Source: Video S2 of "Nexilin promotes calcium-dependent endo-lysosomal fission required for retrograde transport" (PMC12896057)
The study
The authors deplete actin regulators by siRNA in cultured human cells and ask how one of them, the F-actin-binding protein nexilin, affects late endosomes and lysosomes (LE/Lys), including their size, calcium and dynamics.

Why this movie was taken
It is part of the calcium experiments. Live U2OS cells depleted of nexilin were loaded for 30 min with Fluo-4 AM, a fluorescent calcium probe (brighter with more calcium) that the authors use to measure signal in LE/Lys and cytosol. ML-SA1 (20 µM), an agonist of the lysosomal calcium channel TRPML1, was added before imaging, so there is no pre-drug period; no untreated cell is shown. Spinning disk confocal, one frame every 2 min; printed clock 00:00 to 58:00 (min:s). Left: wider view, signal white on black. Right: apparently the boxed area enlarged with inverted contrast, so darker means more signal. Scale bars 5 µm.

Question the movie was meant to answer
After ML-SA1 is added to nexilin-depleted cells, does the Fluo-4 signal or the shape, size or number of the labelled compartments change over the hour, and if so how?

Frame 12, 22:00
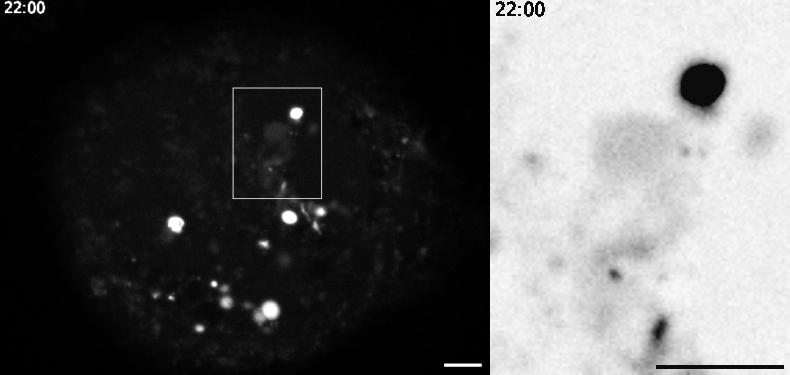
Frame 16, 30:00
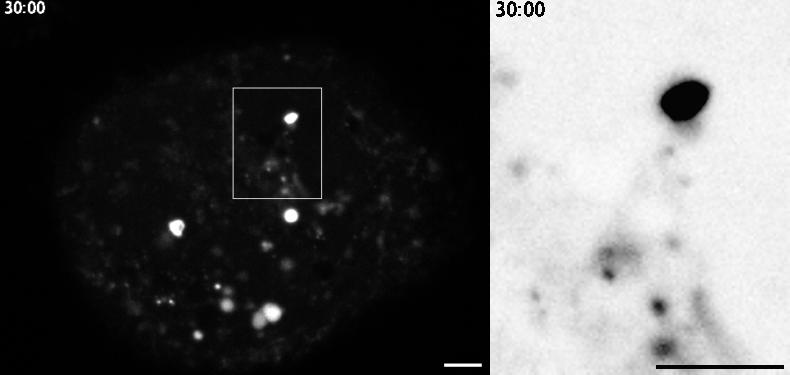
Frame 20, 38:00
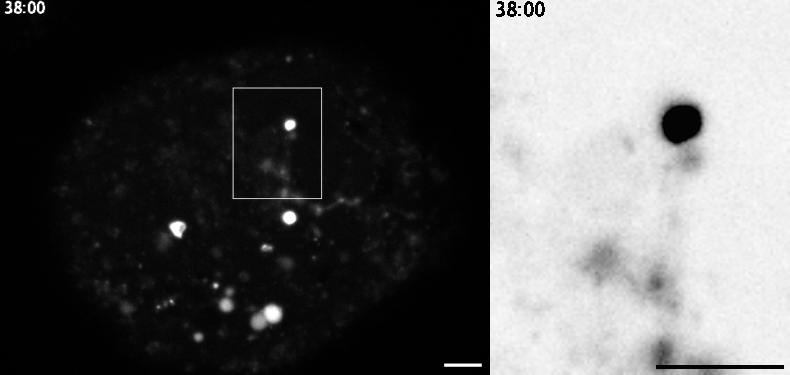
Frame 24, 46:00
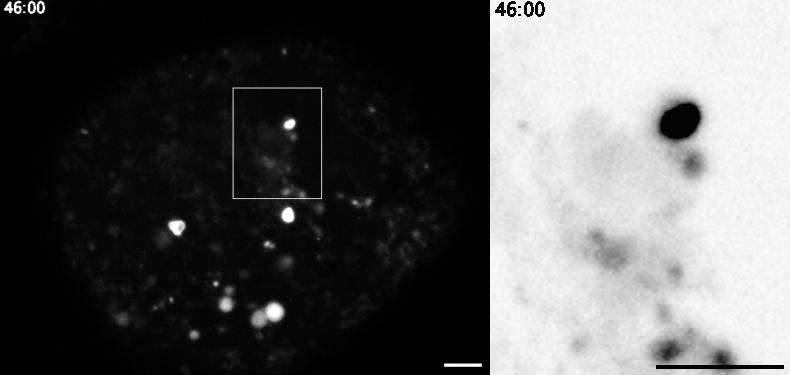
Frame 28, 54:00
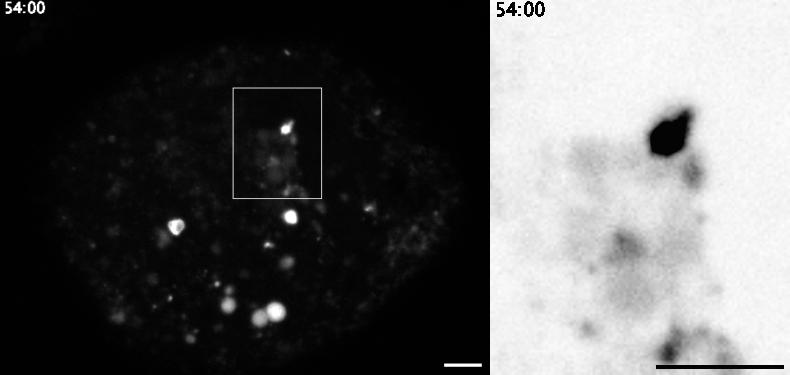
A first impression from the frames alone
A pale bud-like partner stays attached for about 40 min with a sharp brightness step and no confirmed scission. Seen: the bright body becomes pointed on one side at 18:00, and a pale lobe sits there from about 20:00 on. The two travel together, separate briefly (38:00, 46:00), touch again and are still close at 58:00. Inference: a continuous lumen should equalise a freely diffusing dye, so the lasting difference means separate lumens held by a tether, a very restrictive neck, or sorted or gel-like content. A stalled fission product or an arrested kiss-and-run partner fits, and would interest a study of an actin regulator, but loss of nexilin cannot be credited without controls.

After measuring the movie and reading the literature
Pale lysosome stays beside a brighter one
In one drug-treated cell lacking nexilin, a dim dye-filled compartment stays next to a much brighter one for over half an hour without visibly merging, but tracking does not show that the two are physically linked, and a failed split cannot be told from two neighbouring lysosomes.

Late endosomes and lysosomes constantly touch, exchange content and split. The first reader saw a pale bud stay on a bright body for about 40 min after a TRPML1 agonist and asked whether it is a stalled division. The tests that would decide this (dye recovery, 3D, membrane and actin labels, control cells) cannot be run on these data, and the one test that could be run went against a link: 20 of 35 other vesicle pairs, and 30 of 35 in the last 20 min, move less relative to each other than this body and lobe do.

The pale lobe itself is real (1 pair, 1 cell). It is there in every frame 10-30 and faintly earlier, as part of a strand at the body's edge at 8-14 min. Its distance from the body's centre grows from about 1.2-1.4 to 1.5-1.8 um and it swings partly round it. The reported gap at 38 min is shallow (80% of the lobe's net signal remains); the clearest is at 46 min (26%). Both travel over 2 um beyond general drift, so they do stay neighbours, but step-by-step co-motion is significant only over the whole period (p = 0.002), not in the last 20 min (p = 0.19).

The brightness step is only bounded, at about 2-3 fold or more, because the body is clipped in both panels. A small or defocused lobe would also look pale. Transfer of dye cannot be judged.

Of 4 bright bodies in the cell, 2 have a clear, continuous dim partner; 2 have faint, intermittent ones. The bottom pair is the cleaner, yet its steady spacing ranks third of 36 pairs within the range of unrelated ones, so it is no proof of a tether. In Video S1, one group of siNexilin#2 rings touches for about 110 min without agonist, and the control cell also has clusters. Nothing here can be credited to nexilin.

Best reading: separate compartments of unlike content lying close together, tethered or not (about 65%). A slow or arrested fission product remains possible (20%), in line with the paper's fewer and longer tubules, but no neck is seen.

The paper uses the movie as an example of tubulation and fission and does not discuss lasting pairs in the passages read. Attached, unmerged late endocytic organelles are already in print (PMC8186482), as are stalled late endosome buds (PMC9274145). What is left is a modest live example, useful mainly as a reason to measure pair lifetimes with unclipped dye, membrane label and controls.

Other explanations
1. Slow, arrested or completed-but-close fission product, about 20%. For: early strand, distance and valley increase with time; shared net travel; the paper reports fewer and longer fission tubules without nexilin. Against: no neck resolved; an open neck should equalise dye; relative motion not reduced.
2. Repeated kiss-and-run, about 5%. For: lobe trends brighter. Against: p = 0.065, no transfer step, and the body is clipped so a matching loss cannot be measured.
3. Optical: same content, but the lobe is small, partly out of focus or overlapping in projection, about 10%. For: one plane, lobe under about 1 um, clipped display. Against: shared net travel and the bottom pair, whose dim partner is nearly as wide as the bright body. The body's halo alone is rejected for frames 20-30: halo 11-21 grey at the lobe's distance against 55-138 net.
4. Nexilin effect: not testable, no Fluo-4 control or rescue movie. Video S1 control also has clusters.

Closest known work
Nearest: PMC8186482 (opened in passages): HeLa late endocytic organelles attached by ~25 nm filament tethers, and hourglass profiles with small pores, by EM after VAMP7/VAMP8 or CHMP6 loss. Same: attached, unmerged late endocytic organelles. Differs: EM, no calcium dye, no lifetimes. Left as new: only a live example, 2 pairs in 1 cell, of unlike Fluo-4 brightness lasting over 30 min beside each other, with the link unproven.
PMC9274145 (opened in passages): loss of type I coronins stalls late endosome buds before fission; same idea as the stalled-bud reading, with markers and 2-min movies.
PMC8610251 (opened in passages): background on kiss-and-run; spinning-disc imaging itself inhibits lysosome enlargement under PIKfyve inhibition.
PMC11599452 (abstract only): TRPML1 calcium release coupled to incoming vesicle fusions.
PMC12896057 (source): fewer, longer fission tubules without nexilin.

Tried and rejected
Mechanical link from reduced relative motion: came out against for the boxed pair (20 of 35 and 30 of 35 other pairs move less) and inconclusive for the bottom pair (rank 3 of 36). An earlier version of this report used the fixed spacing of the bottom pair as support for tethering; unlinked vesicles are about as steady, so that is withdrawn. Uncorrected steps of a vesicle far away (v1) correlated with the body as well as the lobe did (0.52 and 0.74), showing that drift dominates steps. Step correlation in frames 20-30: p = 0.19. Excess of dim partners near bright bodies: 0.75 against 0.46 expected, but only 4 bodies re-counted in 5 frames. Halo as the lobe: rejected for frames 20-30. Dye exchange: not measurable, clipped. Lobe brightening: trend only. Automatic peak search before frame 12 latched onto the large vesicle and was not used.

